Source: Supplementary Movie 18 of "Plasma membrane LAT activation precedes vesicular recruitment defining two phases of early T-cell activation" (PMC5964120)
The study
The authors drop human Jurkat T cells onto coverslips coated with antibody that stimulates the T-cell receptor, and use several kinds of live and electron microscopy to study signalling microclusters at the cell surface and vesicles carrying VAMP7, a protein of the membrane fusion machinery.

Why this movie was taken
It is a zoomed-in area of a whole-cell movie of the activated surface, imaged 5 min after initial stimulation, when the cell has spread. It was filmed by TIRF-SIM, which shows only a thin layer next to the coverslip at high resolution. Green is ZAP-70-apple, a kinase marking microclusters; red is tagged VAMP7 (emerald in the figure legend, Halo in the movie legend). A grey sphere marks one tracked vesicle; its track line is coloured by time, blue earliest to red latest. Single panel. The printed clock runs from 00:00:00 to 00:01:26, read as 86 s, about 1 s per frame. Scale bar 0.5 µm.

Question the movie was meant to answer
How does a single VAMP7 vesicle behave near the activated surface, and where is it relative to ZAP-70 microclusters over time?

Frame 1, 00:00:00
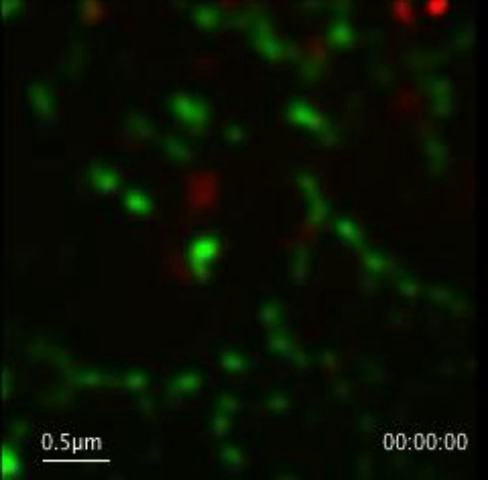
This Jurkat T cell has spread on an antibody-coated coverslip and is signalling through its engaged T-cell receptors. Normally, Lck phosphorylates the receptor tails, ZAP-70 docks on them, and the kinase phosphorylates LAT, which gathers the downstream signalling machinery. Some LAT sits in the plasma membrane and some in intracellular vesicles; VAMP7, a vesicle SNARE, can drive fusion with the surface membrane and in other work has been linked to delivery of that vesicular pool. The movie asks whether a VAMP7 vesicle comes to ZAP-70 microclusters, lingers there or passes on.

Five minutes after contact, ZAP-70 is already concentrated in many discrete microclusters, roughly 0.2–0.3 µm across, so receptor signalling sites are established. Some line up in strings, perhaps following membrane or cytoskeletal structure, which is not labelled here. VAMP7 compartments are fewer and mostly separate from these sites. One dim compartment lies in a gap between microclusters, about 0.4–0.5 µm from a bright one that has fainter VAMP7 at its flank; two brighter ones sit near the edge of the field. Dim VAMP7 could mean less protein or a vesicle deeper in the cell, because illumination fades away from the coverslip. No vesicle is marked as tracked yet, and one frame cannot show movement or fusion.

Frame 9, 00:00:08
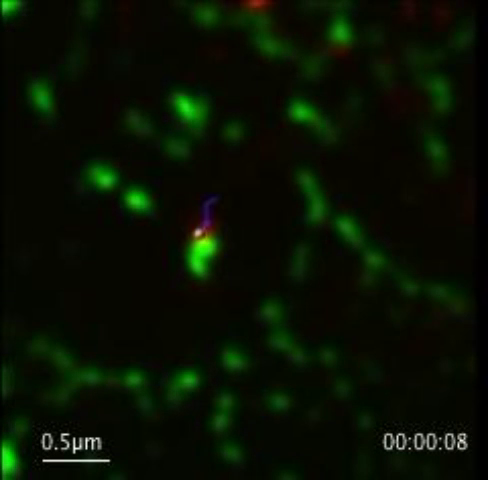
The tracked VAMP7 vesicle has travelled to a ZAP-70 microcluster: it turns out to be the dim compartment from the gap, and within 8 s it crosses about 0.3 µm to the near edge of the bright cluster. It moves in steps, advancing at first, pausing at about 3–5 s, then closing the rest. The average, roughly 0.04 µm/s, is far below the 0.5–1 µm/s typical of motor runs on microtubules, so the vesicle is probably tethered, hindered by cortical actin or only briefly pulled by motors. The microclusters hardly move, so the vesicle comes to the signalling site rather than both being carried by a common flow.

On arrival VAMP7 becomes brighter and more compact and partly overlaps ZAP-70, perhaps because the vesicle has come closer to the membrane. There is no sign of VAMP7 spreading into the membrane, so this shows contact at TIRF-SIM resolution, not fusion. Elsewhere, VAMP7 compartments appear and fade within seconds while ZAP-70 sites persist.

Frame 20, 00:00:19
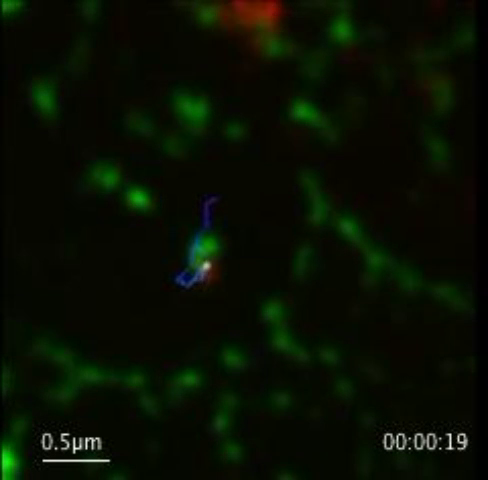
The VAMP7 vesicle does not stop where it first touched the microcluster: it works its way along the cluster to the far end, then turns back against it. It overlaps the ZAP-70 signal at 10 s, lies on its flank at 12 s, and then covers about 0.25 µm in 2 s to emerge just past the far end at 14 s. From there it doubles back more slowly and touches the cluster again by 17–19 s. The vesicle stays close to this site for about 10 s, but a reversal after a faster phase is also what slow random wandering in a crowded cortex would give. Weak, repeated tethering or brief motor pulls are possible without being shown.

VAMP7 nearly vanishes at 12 s yet is bright again at 14 s, so the vesicle probably shifted in depth; complete fusion is unlikely. The ZAP-70 cluster stays put, and its dimming is no clear loss, since neighbours fade too. Separately, a larger VAMP7 compartment builds up beside other microclusters at the field edge, either sliding into view or approaching the membrane.

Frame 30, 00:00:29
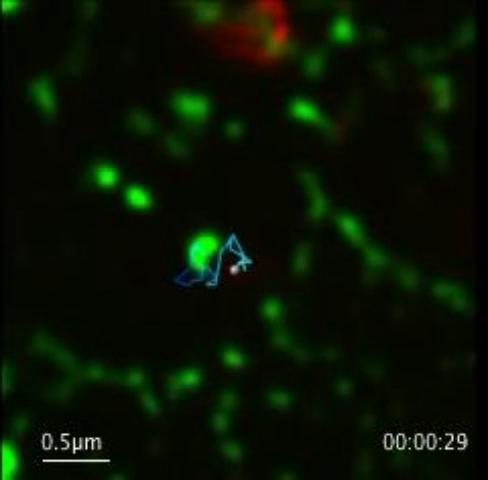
The VAMP7 vesicle stays around the same ZAP-70 microcluster and explores its other flank. It lingers just past the far end until 22 s, jumps about 0.27 µm back along the cluster in 1 s, and carries on outward by about 0.1 µm to 25 s. It then veers away and slows, and by 29 s sits about 0.25 µm from the cluster's centre, separated by a small gap. The single fast step is still slower than a typical motor run, so a brief pull is possible but a long step in otherwise random wandering would look the same. Nothing indicates fusion.

VAMP7 at the vesicle is very faint for most of this path, but depth is hard to read here. From about 19 to 27 s ZAP-70 microclusters across the field lose up to half or more of their brightness and many blur, then sharpen and brighten together at 28–29 s. A temporary loss of focus explains this best, so the recovery is not kinase recruitment triggered by the vesicle, and the faint VAMP7 need not mean a deeper vesicle. The large VAMP7 compartment now shows a brighter rim on one side, perhaps the limiting membrane of a compartment about 0.7 µm wide, or several vesicles grouped together.

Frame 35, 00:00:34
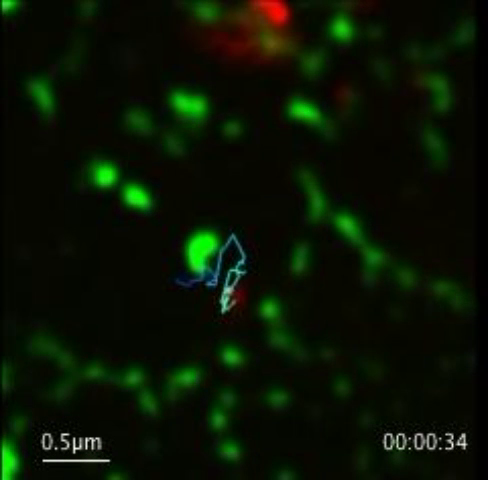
The VAMP7 vesicle leaves the flank of its ZAP-70 microcluster and moves out into the gap between signalling sites, then starts to drift back. It barely shifts from 29 to 31 s, covers roughly 0.2 µm by 32 s, and reaches about 0.45 µm from the cluster's centre at 33 s. By 34 s it has turned back to about 0.35 µm. Contact with this site therefore looks reversible: no firm dock holds the vesicle there. The uneven steps could reflect gaps in cortical actin or a brief motor pull, but chance wandering is enough to explain a departure this short.

VAMP7, almost invisible until 31 s, reappears as a diffuse patch beside the tracked position. The vesicle probably rose toward the membrane and is still intact, although a second compartment entering the thin layer is possible. Meanwhile ZAP-70 stays put, so the site persists without the vesicle alongside. In the large VAMP7 compartment, the bright rim gives way to a compact bright spot at the field edge, suggesting rearrangement or a separate vesicle moving.

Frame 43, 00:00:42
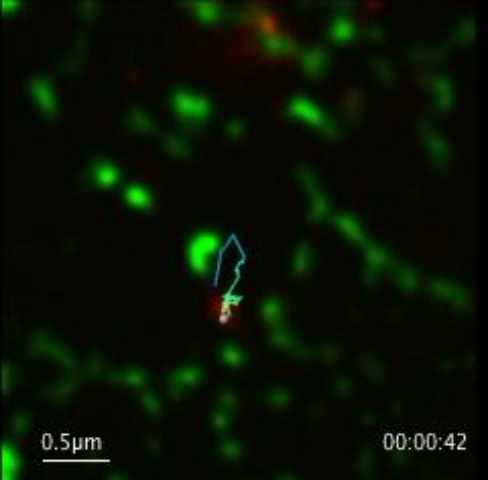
The VAMP7 vesicle now jitters within a small part of the gap between microclusters and does not return to the ZAP-70 site it left, so the drift back seen at 34 s was only brief. Until 39 s it moves back and forth sideways within about 0.15 µm, with steps near 0.1 µm or less and little net travel. It then slips about 0.15 µm farther out, ending roughly 0.5 µm from the bright cluster and 0.3 µm from a smaller one ahead. Cortical actin could be holding it, but a slow random walker lingers this way for several seconds by chance, so no barrier or escape is shown. Approach to the next signalling site could also be chance.

VAMP7 fades around 39 s and returns by 42 s as a brighter patch beside the tracked point, again suggesting movement in depth without complete fusion. The large VAMP7 compartment at the field edge dims from about 39 s with no visible outward spread, so it probably withdraws from the membrane or slides out of view. ZAP-70 sites stay in place.

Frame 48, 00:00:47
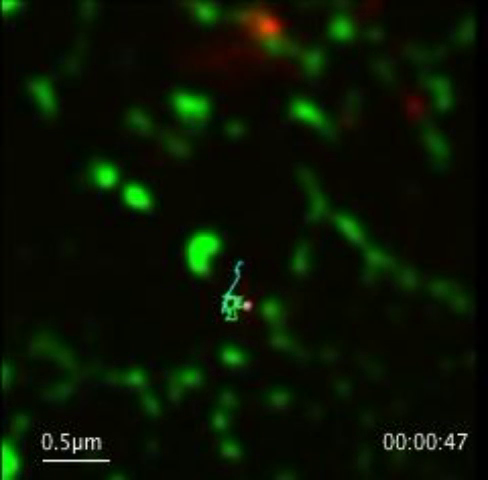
The VAMP7 vesicle is still in the gap between ZAP-70 sites: it circles within about 0.2 µm, then edges toward a different microcluster. The outward slip at 42 s did not last, because by 44–45 s the vesicle has looped back to where it was jittering before. At 47 s it steps roughly 0.1 µm sideways and ends about 0.17 µm from the centre of a smaller ZAP-70 site, close to its edge but not overlapping it. Looping with little net travel is unlike a sustained motor run and fits slow, hindered wandering. At 43–44 s VAMP7 is bright on both sides of the tracked point, about 0.2 µm apart, so this may be an elongated carrier or two vesicles together; the overlaid track hides the middle. The signal is almost gone by 47 s without visible spread into the membrane, so the vesicle probably sinks deeper and its last position is less certain.

At the field edge, VAMP7 brightens again in a compact spot, weakening the idea that the large compartment simply withdrew. Another small VAMP7 vesicle appears from about 45 s and drifts beside two other ZAP-70 sites, which stay in place.

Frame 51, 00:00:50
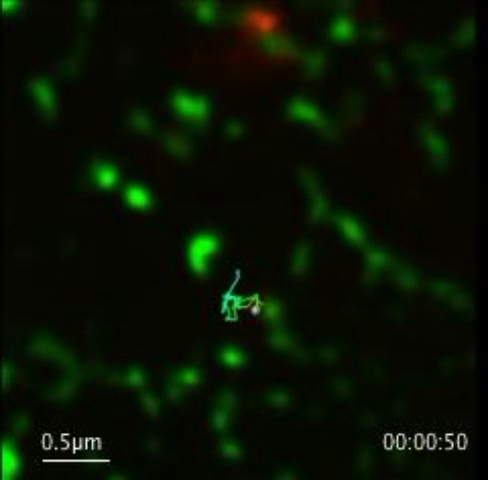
The VAMP7 vesicle has moved out of its pocket to the near flank of the smaller ZAP-70 microcluster. After a sideways step of about 0.1 µm at 48 s, it turns back in shorter steps and by 50 s lies roughly 0.12 µm from the cluster's centre, at the edge of its signal. This is a second close approach to a signalling site, but the zigzag still looks like hindered motion near the membrane, so chance contact and weak capture both remain possible. VAMP7 is only a faint haze here, making overlap and depth uncertain; nothing shows fusion.

The other small VAMP7 vesicle moves about 0.2 µm from one ZAP-70 site toward its neighbour between 47 and 49 s, fading until it is gone at 50 s. It probably sinks out of the thin layer, although fusion at this dim level cannot be excluded. The ZAP-70 sites stay in place; their slight dimming across the field is probably bleaching or display change.

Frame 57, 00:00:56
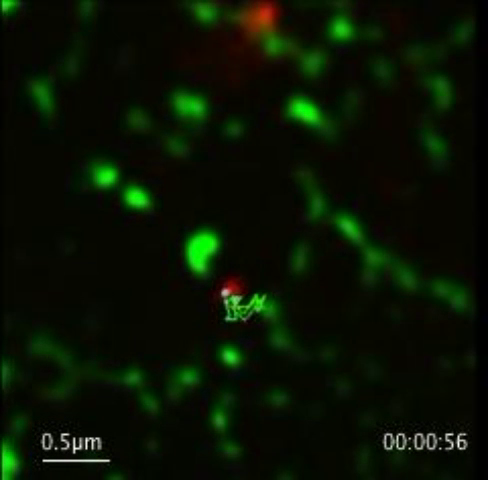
The VAMP7 vesicle lets go of the smaller ZAP-70 microcluster and returns to the gap, so this contact is reversible too. It holds at the cluster's flank until 51 s, shifts about 0.1 µm along it, and stays there through 53 s. It then travels back about 0.2 µm per second for 2 s and slows, ending at 56 s about 0.35 µm from the centre of the bright cluster it visited first. The quick departure argues against stable capture by this site. A brief motor pull could explain the fast part, while the return over covered ground needs no more than chance.

VAMP7 is only a faint haze during the contact, but at 56 s it becomes a bright, compact spot beside the tracked point. The vesicle has probably risen toward the membrane. One bright frame cannot exclude the start of fusion, but no spread is visible. The ZAP-70 sites stay in place throughout.

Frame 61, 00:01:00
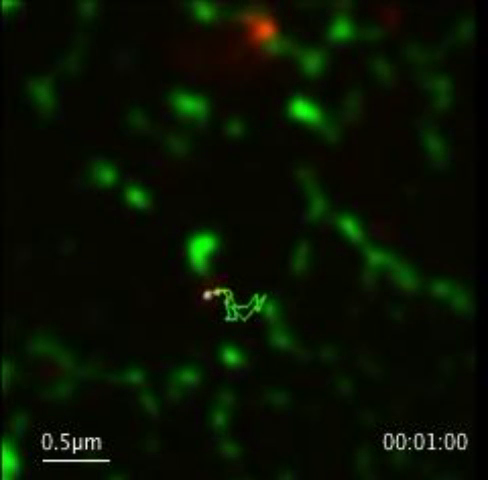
The VAMP7 vesicle moves off again and creeps back toward the first ZAP-70 microcluster, passing just beyond its narrow end without overlapping it. It covers only about 0.15 µm in 4 s, slowing almost to a stop at 58–59 s before a step of roughly 0.08 µm. That puts it about 0.2 µm from the cluster's tip. Because it moves mostly past the site, its distance from the cluster's centre hardly changes. Slow, halting travel on this return again suggests hindered motion near the membrane, not a motor run.

VAMP7's bright spot fades within about 2 s, leaving a thin haze near the track by 60 s. Sinking away from the membrane explains this best, since no outward spread appears, but fast fusion could be missed at this frame rate. At the field edge, the compact VAMP7 spot shifts about 0.1 µm nearer a ZAP-70 site, and a faint compartment emerges elsewhere. ZAP-70 sites stay in place; several dim in the last frame, too briefly to call kinase loss.

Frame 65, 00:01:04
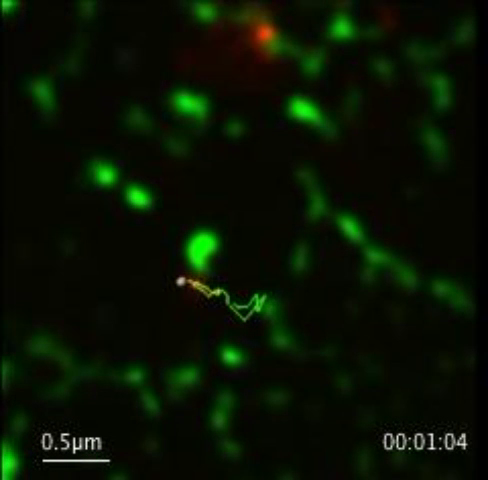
The VAMP7 vesicle completes its pass around the narrow end of the first ZAP-70 microcluster and starts up its other side, returning to this site without settling on it. It moves about 0.2 µm in 4 s, in steps of roughly 0.05–0.08 µm, mostly in one direction. Its tracked position ends about 0.3 µm from the cluster's centre. This steadier drift is still well below typical motor speed, so slow, hindered movement along the cortex remains likely, and chance return is possible.

VAMP7 itself strengthens a little by 63–64 s, as a narrow patch between the tracked point and the cluster's tip, just touching ZAP-70. The vesicle is probably rising again, which weakens fusion as the cause of the fading before 60 s. Because the patch lies about 0.1 µm from the tracked point, contact may be closer than the track suggests.

ZAP-70 sites hold position and regain brightness, so their dimming at 60 s was not kinase loss. At the field edge, the compact VAMP7 spot stretches toward a neighbouring ZAP-70 site, then rounds up beside it.

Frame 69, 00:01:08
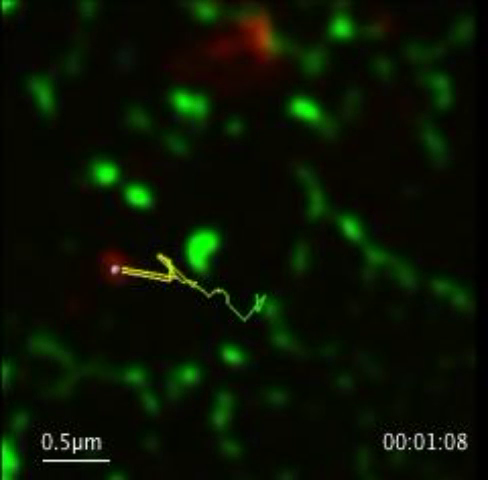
The VAMP7 vesicle breaks out of its slow drift and leaves the first ZAP-70 microcluster with two fast steps separated by a brief retreat. It moves nearly 0.3 µm along the cluster's outer flank by 65 s and steps back about 0.1 µm. After a further sideways shift, it jumps roughly 0.4 µm away by 68 s, ending about 0.65 µm from the cluster's centre on the side away from its earlier pocket. The last step approaches motor speed, so a short microtubule pull or sudden release from a tether or actin corral is plausible.

VAMP7 flares at 65 s, is only a trace by 67 s and returns as a softer patch at 68 s. Depth changes of an intact vesicle fit best, but the near-gap before the jump means a second vesicle could have been linked to the track. No outward spread indicates fusion, though 1 s sampling could miss it.

ZAP-70 sites stay put. In the large VAMP7 compartment, the compact spot broadens into a diffuse patch with an extension, suggesting reshaping or several vesicles separating.

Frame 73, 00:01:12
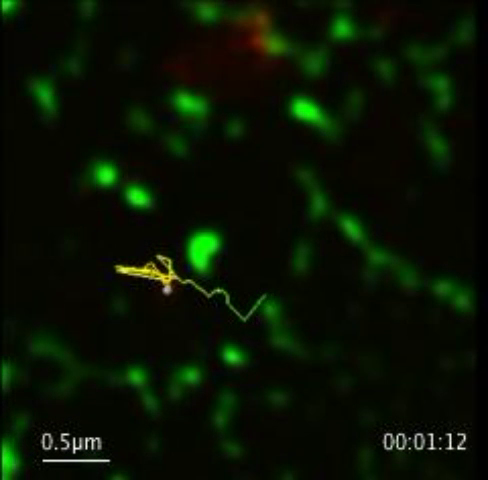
The VAMP7 vesicle does not get away from the first ZAP-70 microcluster after all: it moves back toward it, so the jump at 68 s was an excursion rather than a lasting release. It recovers about 0.2 µm in the first second, then slows to steps of roughly 0.06–0.08 µm through 71 s. By 72 s it has veered about 0.1 µm sideways, ending about 0.4 µm from the cluster's centre without touching it. The return could be elastic recoil on a tether or a brief motor pull back, but one reversal could equally be chance, or a second vesicle joined to the track at 68 s.

VAMP7 fades from a soft patch at 68 s to a barely detectable trace, without visible outward spread. The vesicle probably sinks again, so its later positions are less certain. Established ZAP-70 sites hold still. From 70 s a very dim new ZAP-70 patch becomes detectable about 0.3 µm from the excursion's far point, perhaps a small site forming or an existing one rising into detection; the vesicle has already turned back, so nothing links the two.

In the large VAMP7 compartment, the broad patch fades and narrows by 72 s into a strip partly overlapping a neighbouring ZAP-70 site, suggesting reshaping or a change in depth.

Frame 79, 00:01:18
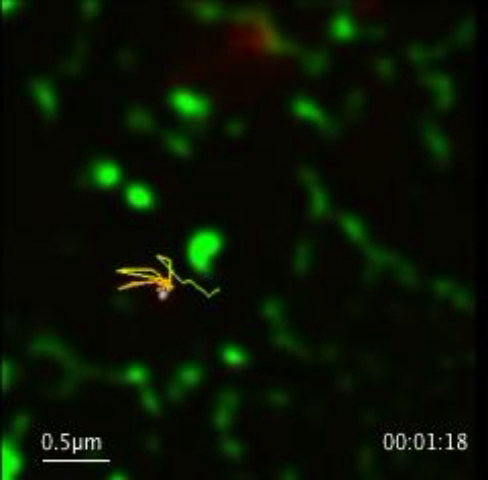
The VAMP7 vesicle lingers on the outer side of the first ZAP-70 microcluster, near it but not docked. Its tracked position slips about 0.1 µm sideways by 74 s, barely moves until 76 s, then zigzags in steps of 0.06–0.08 µm. It ends at 78 s within 0.1 µm of where it began, roughly 0.45 µm from the cluster's centre. This slow jitter is unlike active transport or firm capture and fits hindered wandering close to the membrane. The track line gains a second long outward spike from 75 s, although the marked vesicle never goes there. A very faint VAMP7 haze does lie about 0.3 µm beyond the spike's tip at 74–76 s, so a brief excursion or a second dim vesicle cannot be excluded.

VAMP7 is only a faint haze at the track, so the vesicle probably remains deep; nothing indicates fusion. In the large compartment, VAMP7 gathers into a compact spot beside a ZAP-70 site by 74 s, then dims and becomes diffuse, probably through reshaping or a change in depth. ZAP-70 sites hold position, and the very dim new patch persists.

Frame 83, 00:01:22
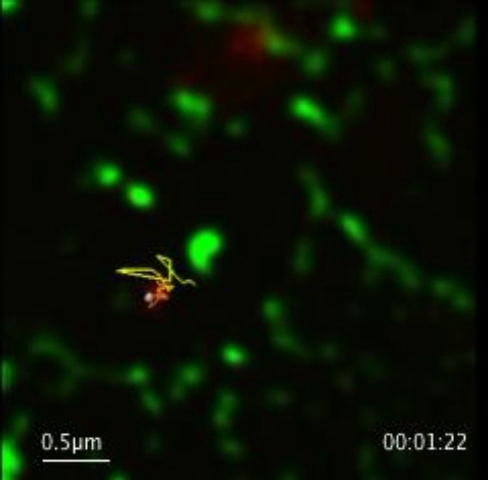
The VAMP7 vesicle stays on the outer side of the first ZAP-70 microcluster, then shifts farther from that site. Its tracked position hardly changes until 80 s, moves about 0.05 µm at 81 s and then jumps roughly 0.14 µm by 82 s, ending about 0.55 µm from the cluster's centre. That single step is no larger than earlier ones, so it is not evidence of directed departure.

VAMP7, a faint haze since 72 s, strengthens at 82 s around and beside the tracked point, although the overlaid track makes its outline uncertain. The vesicle is probably rising again and intact, which weakens fusion as the cause of the fading. The second spike goes from the track while the older outward one stays; earlier extra strands of the line were dropped in the same way after a few seconds, so this does not settle whether the vesicle made that excursion.

In the large compartment, VAMP7 gathers into a compact spot beside its ZAP-70 neighbour at 79–80 s, then is diffuse again by 82 s. ZAP-70 sites hold position.

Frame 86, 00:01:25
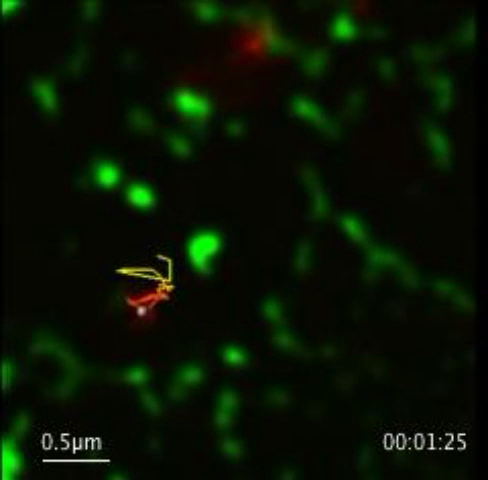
The VAMP7 vesicle moves farther from the first ZAP-70 microcluster, reaches the very dim new ZAP-70 patch, then swings sideways and partly back. It steps roughly 0.16 µm outward by 83 s, slows to about 0.06 µm, then turns and covers about 0.17 µm by 85 s, ending near 0.65 µm from the first cluster's centre. At 83–84 s its tracked position lies within about 0.1 µm of the dim patch's centre, so it meets a weak or newly visible site. The turn argues against a sustained motor run, and such a brief meeting may be chance.

VAMP7 glows beside the track at 83 s, is weakest at 84 s and returns by 85 s, so the vesicle is probably intact and varying in depth. Over the movie it approaches signalling sites repeatedly without lasting capture or demonstrable fusion, although brief fusion could be missed.

VAMP7 in the large compartment gathers again into a compact spot touching its ZAP-70 neighbour by 84–85 s. ZAP-70 sites hold position.

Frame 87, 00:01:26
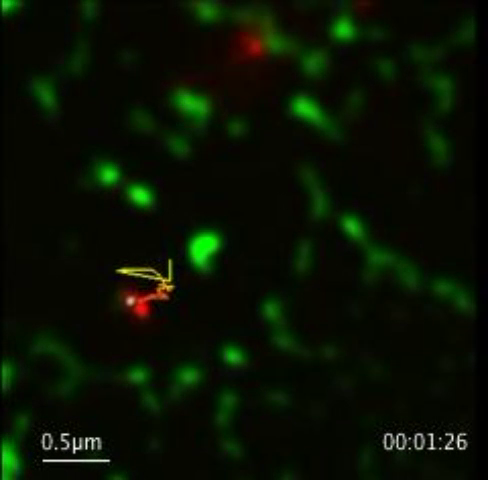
The VAMP7 vesicle ends the movie still moving locally and probably intact, about 0.65–0.7 µm from the centre of the first ZAP-70 microcluster and docked at no bright site, although its tracked position is again at the edge of the very dim new ZAP-70 patch. That position steps back roughly 0.12 µm, to about where it was at 84 s, one more short reversal that chance wandering can explain. VAMP7, however, turns from a haze into a bright, compact spot about 0.1 µm from the tracked point, on the side away from the patch and close to the position marked at 85 s, so the vesicle itself may have moved less than the track implies. It has probably risen toward the membrane. This recovery argues against complete fusion before now, provided it is the same vesicle; one bright frame at the end cannot show whether fusion follows.

ZAP-70 sites hold position, and the large compartment's compact VAMP7 spot remains beside its neighbour. Over 86 s the vesicle visits signalling sites reversibly, while the sites themselves persist.

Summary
This Jurkat cell is signalling through receptors held by coverslip antibody. ZAP-70 normally docks on phosphorylated receptors and phosphorylates LAT; in other work, VAMP7 helps deliver vesicular LAT to the synapse (PMC7916135). Here the main ZAP-70 microclusters are established at 0 s and hold position for 86 s, while VAMP7 compartments move, fade and reappear among them. One very dim ZAP-70 patch first becomes detectable at 70 s.

The tracked vesicle reaches a bright ZAP-70 site by 8 s, overlaps it around 10 s, works along both flanks, and moves into a neighbouring gap by 33 s. It lingers there, touches a smaller site at about 50–53 s, and is back in the gap, with bright VAMP7, at 56 s. It then rounds the narrow end of the first site (60–64 s), makes a fast excursion and return (65–72 s), lingers on the outer side, and meets the dim new patch at 83–84 s. It ends about 0.65 µm from the first site's centre. Overall it wanders about 1 µm like a slow, uneven random walk. VAMP7's fading and recovery probably reflect depth changes, except that a loss of focus at about 19–27 s blurs that reading.

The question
The movie answers partly. The vesicle stays near the activated surface and moves between and around ZAP-70 microclusters, contacting them reversibly. It meets the first site at 8–13 s and again by 17–19 s, comes to the edge of a smaller site at 50–53 s, and is clear of both at 34, 56 and 86 s. The bright sites persist without it. Lasting capture and fusion are not seen; compact VAMP7 at 56 and 86 s fits an intact vesicle. However, VAMP7 is often nearly invisible (12, 47, 72 s) and sometimes sits 0.1 µm from the tracked point, so identity is uncertain. The same path laid at random elsewhere in this field meets ZAP-70 about as often within chance limits, so one vesicle does not show targeting. LAT is not labelled; in other TIRF-SIM work it lies beside ZAP-70 rather than on it (PMC6336795), so contact at a cluster's edge could still matter.

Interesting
First, VAMP7 repeatedly fades and recovers, as before 56 s and before 86 s. The vesicle may bob toward and away from the membrane, sampling it without fusing. I am moderately sure; a linking error or second vesicle could mimic this, and at 43–44 s VAMP7 lies on both sides of the track. Multi-angle TIRF would measure depth, and pH-sensitive VAMP7 would reveal fusion.

Second, the vesicle alternates jitter with fast steps and revisits the same ground, notably the 68 s excursion and return. It looks tethered or caged, yet its own steps taken in random directions spread just as far, at roughly 0.003 µm²/s by the printed clock and bar; the parent whole-cell movie's clock and bar would make it slower still. Hindered diffusion is therefore enough, while a weak tether, a large actin corral or short motor pulls remain possible. Imaging actin and microtubules, disrupting each acutely, and comparing many tracks with randomised ZAP-70 positions would test cause and targeting.

Third, a large VAMP7 compartment, about 0.7 µm wide at 29 s, reshapes beside ZAP-70 sites, forming compact spots at 56, 74 and 84–86 s. It could be an endosome sorting cargo or clustered vesicles. I am unsure which. LAT and endosome markers with correlative electron microscopy would tell.

